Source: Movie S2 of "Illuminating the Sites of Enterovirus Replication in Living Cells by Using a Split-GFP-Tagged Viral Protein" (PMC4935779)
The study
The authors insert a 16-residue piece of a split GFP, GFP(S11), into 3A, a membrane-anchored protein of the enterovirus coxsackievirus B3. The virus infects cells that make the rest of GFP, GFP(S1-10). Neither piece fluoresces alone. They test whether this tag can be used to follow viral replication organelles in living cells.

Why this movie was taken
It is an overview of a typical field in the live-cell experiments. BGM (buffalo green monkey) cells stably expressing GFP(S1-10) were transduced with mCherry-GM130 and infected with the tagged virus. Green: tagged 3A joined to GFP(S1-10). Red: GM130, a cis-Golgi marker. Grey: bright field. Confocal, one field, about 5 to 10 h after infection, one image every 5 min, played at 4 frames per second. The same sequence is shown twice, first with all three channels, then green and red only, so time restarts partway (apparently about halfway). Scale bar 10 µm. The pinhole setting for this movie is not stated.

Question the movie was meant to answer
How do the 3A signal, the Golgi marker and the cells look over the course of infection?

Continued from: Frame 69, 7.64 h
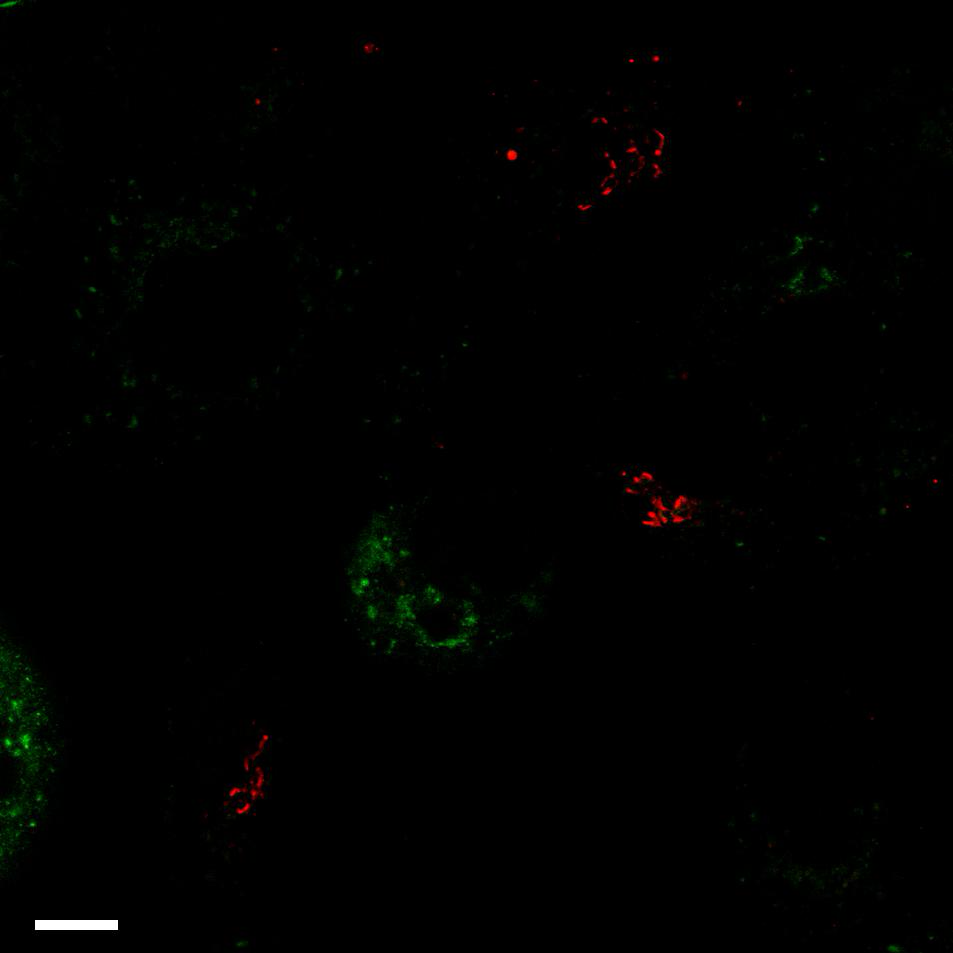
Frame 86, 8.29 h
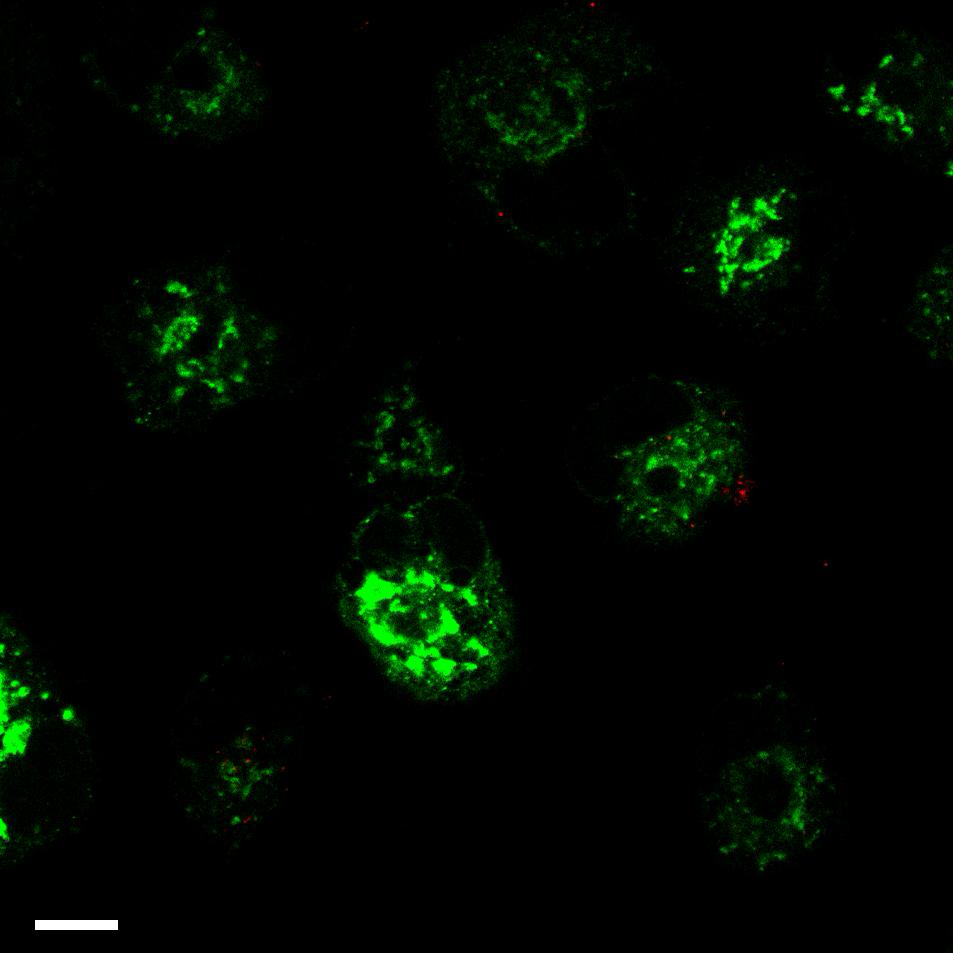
The infected cells have left the slow early phase: 3A now rises steeply while the Golgi breaks down, over about 1.3 h of real time. In the right-of-centre cell, a few 3A specks lie among the GM130 elements by 7.75–7.79 h, just as the ribbon breaks, and the ribbon is reduced to specks by 8.06 h while 3A is still dim. Masking is therefore unlikely, which strengthens the case for dispersal. A 3A-poor GM130 cluster is then at that cell's edge, though its transport there is not seen. The uppermost cell loses its GM130 more gradually. The lower-left Golgi stays clustered until 8.18 h, when small 3A puncta already touch it; 3A is clear among its pieces at 8.22 h and most GM130 is gone by 8.26 h. All cells brighten together at 8.22 h, so a shift in field or focus probably exaggerates that jump.

In the central cell, 3A signal rises about sevenfold, first filling the cytoplasm around the pocket, then gathering into thick masses from 8.06 h, probably as replication organelles proliferate in shrinking cytoplasm. The middle-left cell's wide ring also contracts. Faint 3A rims the central nucleus from 7.75 h, before that clumping, consistent with 3A in nuclear envelope or adjoining ER.

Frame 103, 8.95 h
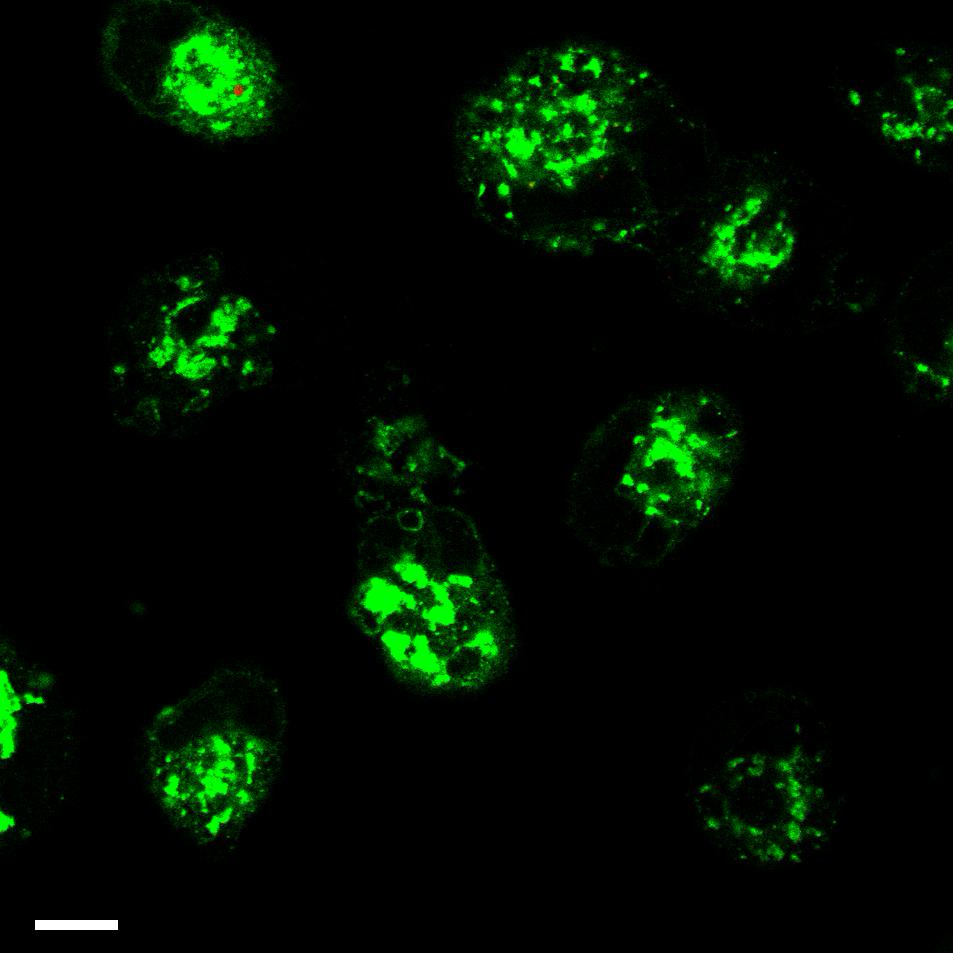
The late-starting cells now go through their main burst of 3A accumulation, so lateness in this field is mostly a delayed start. The upper-left cell goes from a haze at 8.41 h to a packed mass by 8.84 h, nearly an hour of real time. The uppermost and lower-left cells brighten in parallel, with fine specks coarsening into clumps, probably as replication organelles proliferate and cluster. The lower-right cell gains much less, so its accumulation rate does differ.

The Golgi is now almost gone. GM130 fragments in the lower-left cell and the edge cluster right of centre vanish by 8.53 h, while 3A there is still modest, so masking is an unlikely cause. One mCherry body inside the upper-left 3A mass could be a Golgi remnant or an aggregate.

As 3A rises, it rims more nuclei and lines one in the uppermost cell with bright puncta. In the central cell, the advanced masses mainly rearrange into separate blocks. Small 3A rings appear above its masses and, briefly, in the middle-left cell, probably membrane-bounded vacuoles.

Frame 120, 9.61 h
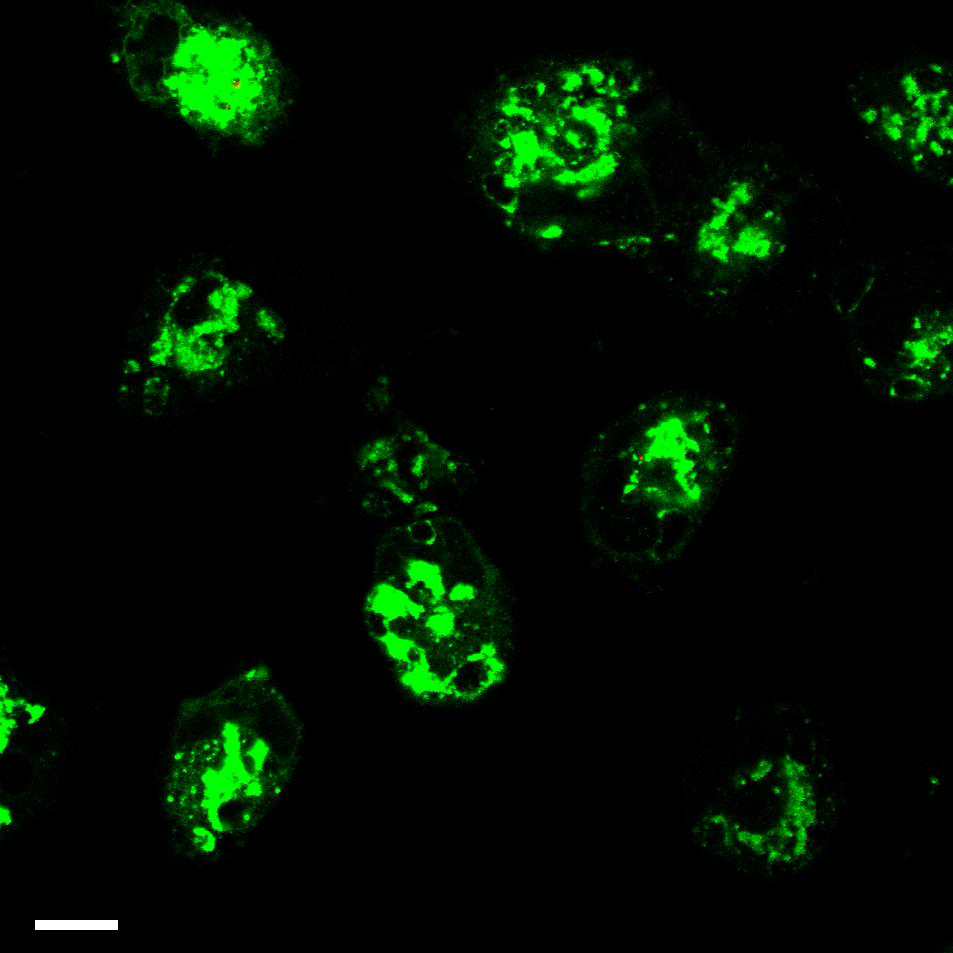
The infected cells now mostly consolidate 3A-bearing membranes, over about 1.3 h of real time. In the lower-left cell, the scattered clumps join into a tall central mass by about 9.26 h, leaving small puncta around it. This repeats what the central cell did earlier, so late-starting cells appear to follow the same sequence: burst, then coalescence. Replication organelles are probably packing together in contracted cytoplasm, although saturation could exaggerate the merging. The upper-left mass fills in further, while the lower-right cell still gains only modestly.

Clear compartments are also becoming part of this late state. A dark space opens at the base of the lower-left mass by 9.50 h and is larger by 9.61 h, probably a swelling vacuole. In the central cell, the small 3A ring at the top persists throughout, so it is a stable membrane-bounded structure, and 3A closes around the basal space. Only tiny mCherry specks remain, with no sign of Golgi reassembly.

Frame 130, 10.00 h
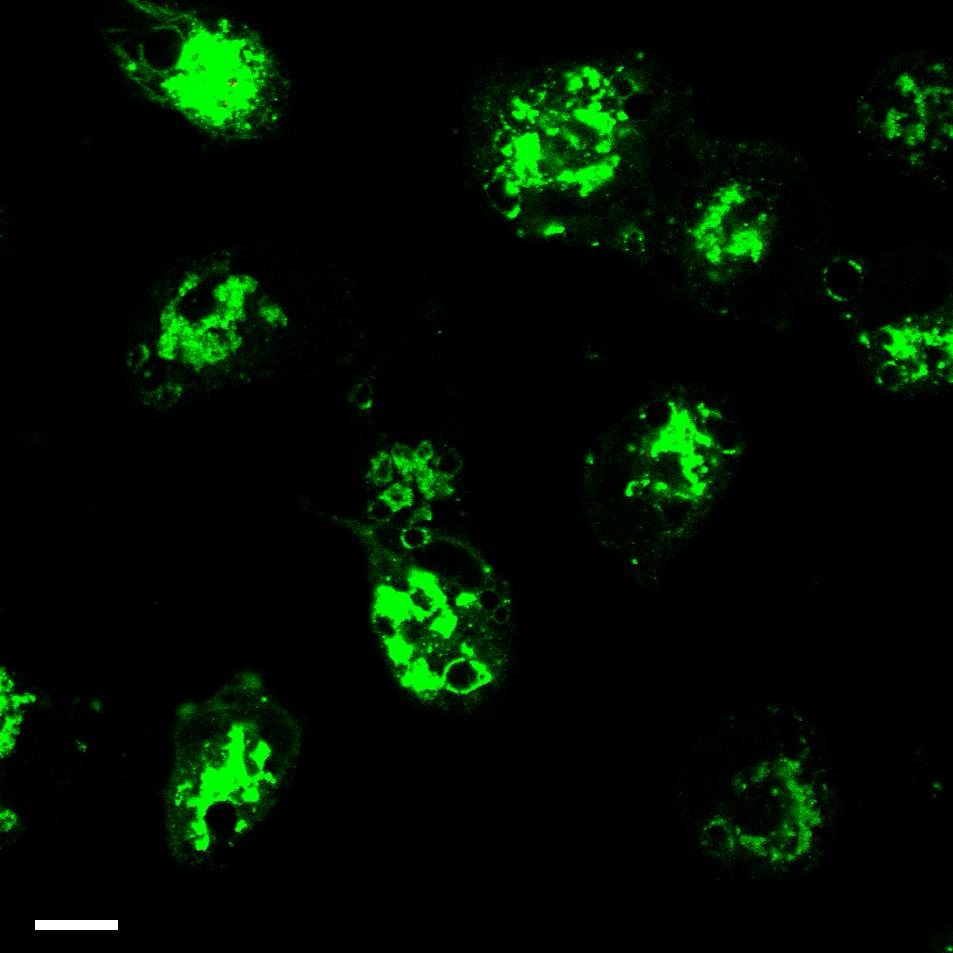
The infected cells end the movie with 3A increasingly bordering round compartments, while their large 3A masses change little over about 45 min of real time. The right-edge cell shows this best: two separate 3A arcs come to surround a round clear space by about 9.8 h and stay there. The central cell's basal space also rounds up within a sharper ring, and the lower-left cell's space enlarges. These are probably swelling vacuoles or membrane blebs, perhaps driven by disturbed ion and membrane balance late in infection. The right-edge ring stands apart from the main mass, favouring 3A on or against the bounding membrane over simple crowding by organelles.

In the small cell above the central one, the collapsing 3A clump resolves into several neighbouring rings by 9.88 h, so its remains look vacuolated rather than merely compacted. Focus may help reveal them. GM130 shows no recovery, and the right-of-centre speck fades from this plane.

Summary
Coxsackievirus B3 makes 3A as part of its polyprotein, and 3A settles into host membranes that are converted into replication organelles. The tag shows where 3A accumulates, with a delay, and not RNA synthesis itself. The movie shows 5–10 h twice, so I give estimated real times. At 5 h the cells are flat; two hold clear 3A puncta, and three with little 3A keep a perinuclear Golgi. From about 5.5 to 7 h, GM130 elements separate, fragment and disappear, each cell on its own schedule. 3A gathers among the fragments as they disperse, then rises steeply; the upper-left cell fills between about 6.6 and 7.7 h. Cells meanwhile retract and round, probably through protease damage to cytoskeleton and adhesion. After the burst, 3A puncta coalesce into masses, from about 6.1 h in the central cell and 8–8.5 h in the lower-left one. 3A rings clear compartments from about 7.7 h in the central cell and in more cells by 9–10 h, when one small cell appears to collapse.

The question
The 3A signal goes from sparse puncta to dense perinuclear masses, then also rings around vacuole-like spaces. GM130 goes from ribbons to fragments to near absence without recovery, and the cells go from flat to rounded. The movie answers this overview question clearly: compare labels 5.00 and 6.98 h for the cells, and 7.56, 8.29 and 10.00 h for 3A and GM130. It answers only partly where 3A first accumulates and whether it drives Golgi loss, because mixing with GM130 is brief, focus shifts, and few cells carry marker. A few specks away from the Golgi come first in two GM130 cells; in other work such early foci match replication organelles joined to the ER (PMC6561026). It cannot show that 3A sites are replicating RNA, and no uninfected cells are shown to exclude effects of imaging.

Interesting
1. Contraction and separation of the Golgi ribbon precede strong 3A signal, most clearly in the lower-left cell, but its final GM130 loss takes only about 5–10 min and coincides with 3A arriving among the pieces. Low amounts of viral protein may suffice, or the reporter may lag. Order: fairly sure; cause: unsure. Bleaching alone would not produce staggered fragmentation. Test with a fast RNA reporter, mock-infected cells, and GBF1 or PI4KB inhibitors.

2. 3A rings clear compartments in several cells late on. These may be vacuoles bounded by 3A-bearing membrane, or spaces with organelles pressed around them. Rings: sure; identity: unsure. Test by correlative electron microscopy with ER, endosome and plasma-membrane markers, and a fluid-phase dye.

3. Cells differ in both onset and rate: late starters still burst, but the lower-right cell stays dim. Its infection may be weaker, or its GFP(S1-10) may be limiting. Difference: fairly sure, in one focal plane; cause: unsure. Test with z-stacks, measured GFP(S1-10) levels, and 3A and double-stranded RNA staining in the same cells.

